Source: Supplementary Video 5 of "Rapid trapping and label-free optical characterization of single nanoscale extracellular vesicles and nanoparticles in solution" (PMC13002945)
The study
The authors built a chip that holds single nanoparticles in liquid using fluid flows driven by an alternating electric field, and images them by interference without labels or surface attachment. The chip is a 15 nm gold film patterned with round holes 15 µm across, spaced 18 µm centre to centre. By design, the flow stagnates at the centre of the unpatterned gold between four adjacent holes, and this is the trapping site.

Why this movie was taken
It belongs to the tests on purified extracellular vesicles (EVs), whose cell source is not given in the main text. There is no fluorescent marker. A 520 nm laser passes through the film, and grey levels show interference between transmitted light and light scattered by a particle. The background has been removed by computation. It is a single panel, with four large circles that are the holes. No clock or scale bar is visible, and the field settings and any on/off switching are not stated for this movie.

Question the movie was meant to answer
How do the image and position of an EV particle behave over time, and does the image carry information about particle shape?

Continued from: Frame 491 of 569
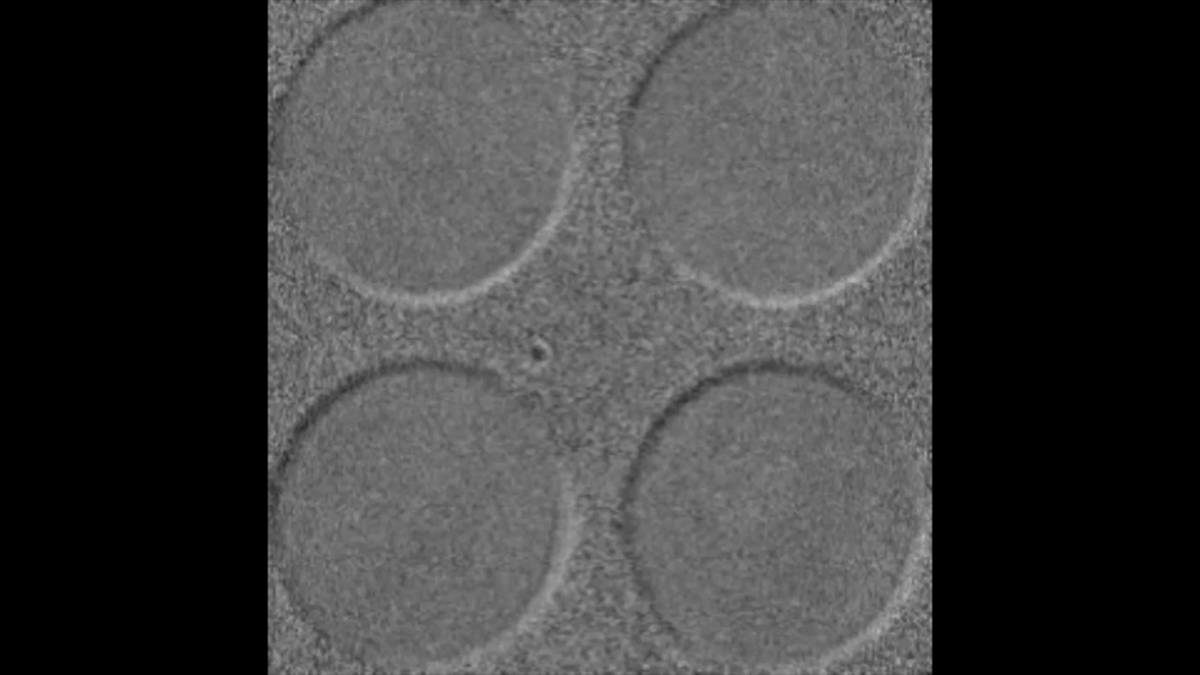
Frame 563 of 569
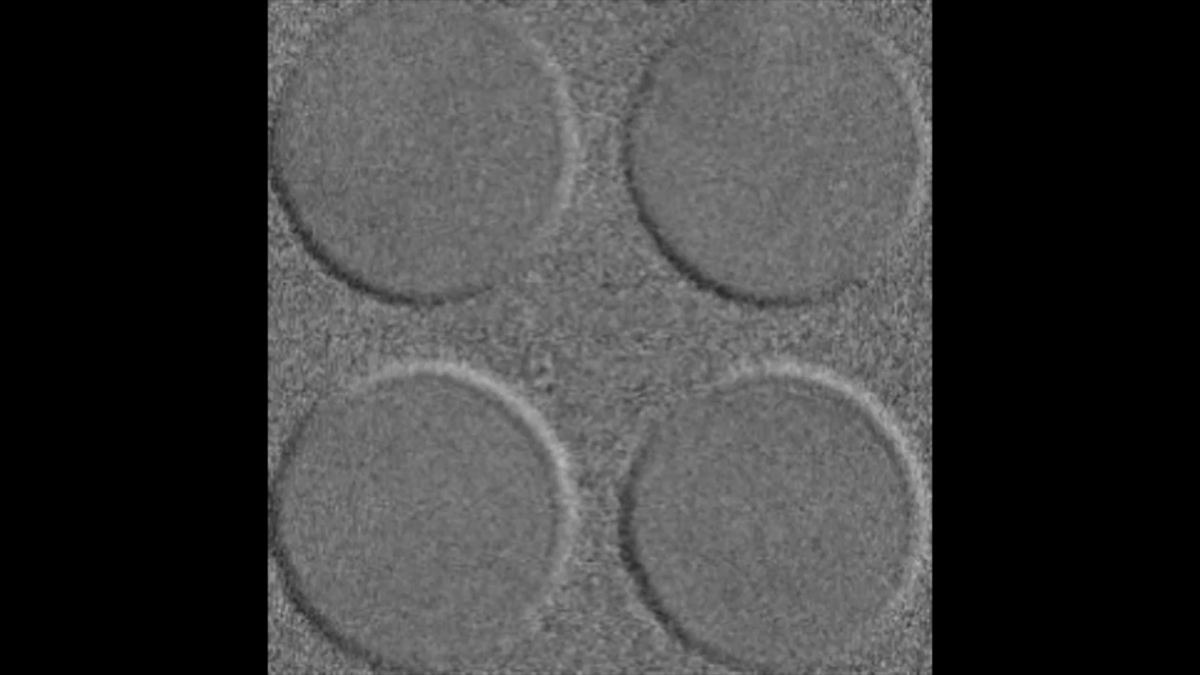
The vesicle particle is still diffusing without effective trapping. It wanders about 3 to 4 µm from the stagnation point, stepping out and back by under 1 µm, then shifts by about 1.4 µm sideways to the direction of the trap, ending roughly 3.5 µm away. The inward run I raised last time as possible restored flow did not continue, so chance Brownian motion explains it better. Lingering could also mean drag near the gold or brief sticking, but the last step argues against firm adhesion.

Its core stays dark while the ring goes from nearly complete to broken and partial, so the particle probably stays on one side of focus as its height varies. It ends as faint flecks, so that last position is less certain; comparably strong hole rims did not hide it just before, which favours height drift over image shift. The round ring shows no sustained elongation, so the tumbling inferred in the trap is not confirmed here, and shape remains unresolved.

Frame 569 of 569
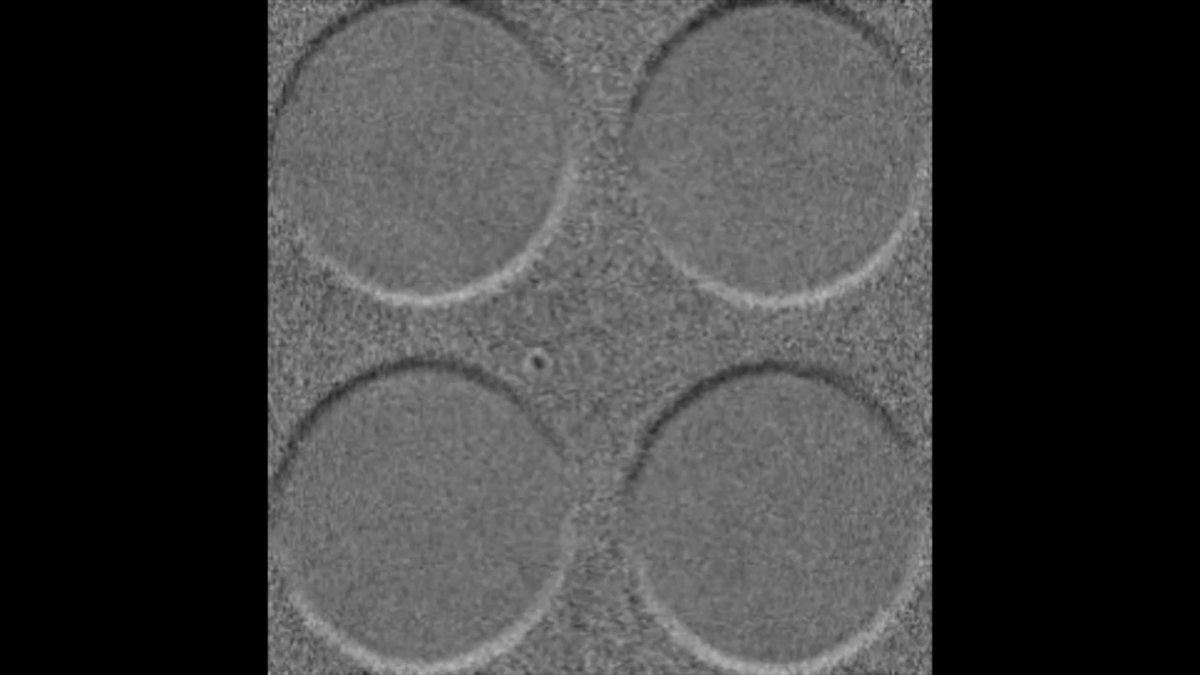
The vesicle particle ends the movie still untrapped, about 3.4 µm from the stagnation point, showing no inward return. It moves only about half a micrometre along the gold, slowly at first and then hardly at all, so Brownian motion suffices and part of the shift may be the chip's own movement. The faint flecks become a dark core and then a nearly complete bright ring at almost the same place, which confirms the last uncertain position as the particle. The core stays dark while the hole rims weaken and reverse, so a modest height change on one side of focus remains the best reading.

Overall, the particle stayed within about 0.8 µm of the trap centre while bright and elongated, but wandered to about 4 µm after release, supporting flow trapping over adhesion. Its contrast dipped briefly but it was never missing for long, so one particle was probably followed after release. A briefly upright, elongated core soon rounds again, so it does not restore the tumbling reading. The elongation in the trap was sustained and real, but it disappeared at release, so an elongated particle seen differently at other heights and a pair of vesicles that separated both remain possible.

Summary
Extracellular vesicles are cell-derived, membrane-bound packets that scatter light weakly and diffuse quickly. Here, converging flow should oppose that diffusion while leaving the vesicle free to turn. Without a clock, times are frame numbers.

From frame 1 to about 209, the particle stayed within about 0.8 µm of the stagnation point as a bright, elongated image whose axis changed direction at random every few frames. The 3 kHz label was shown for only part of this time. At frames 210–211 its contrast inverted and it began to drift outward, probably marking release; the "a.c. off" label appeared a little later, from about frame 223. The particle faded around frames 227–237 while shifting to about 2 µm out, then reappeared there as a bright spot by frame 241. It lingered about 1.5 µm out through frames 277–329, drifted outward by frame 343, reached about 4 µm near frame 465 and ended about 3.4 µm away. With no restoring flow evident, Brownian motion in three dimensions explains the wandering and the repeated contrast reversals.

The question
The movie answers partly. Position is the clearer half: in the trap the spread stops growing after about ten frames, whereas after release it keeps growing, supporting flow trapping over firm adhesion. The image is steadily bright in the trap and then alternates between bright spot, ring and dark core. The paper's bead and other vesicle recordings likewise show bright held particles and dark cores with rings once they wander. Height is therefore the likely main cause of the reversals, although chip motion contributes. Contrast drops to the noise only briefly, near frames 231 and 419, so one particle was probably followed after release.

The image does carry shape information while the particle is trapped. It is elongated in about nine frames in ten, roughly 0.8 by 0.45 µm after blurring, well beyond what noise gives a round spot, while a single trapped bead looks round. This suggests a non-spherical vesicle, a cluster or a close pair. After release the image is round within the noise, so the two phases do not agree and the shape is not settled.

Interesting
First, the elongation vanishes at release. Two vesicles may have shared the trap and separated, as two beads can share a site in the bead recording and two particles can share a related trap at 2.5 kHz (PMC10412615); or one elongated, possibly soft, vesicle may look round at other heights. The axis keeps its direction for about three frames, slow for a vesicle about 200 nm across with this much jiggling, which also favours something larger or a pair. No second particle was clearly seen leaving. Confidence is low to moderate. Raising the frequency to expel a second particle, and imaging spherical beads and liposomes at several heights, could separate these.

Second, the particle lingered near 1.5 µm with the field off, then moved on. Brief sticking of surface proteins or glycans to gold is possible, as are hindered diffusion near the wall and chance. Confidence is low. Timed three-dimensional tracking on passivated gold, before and after protease treatment, would test this.

Third, a particle with similar contrast was still visible long after field exposure, so vesicle rupture is not evident. It may have stayed intact, but membrane integrity was not measured. Confidence is low to moderate. A membrane dye and a lumen dye, with detergent as a lysis control, could show whether it leaks.

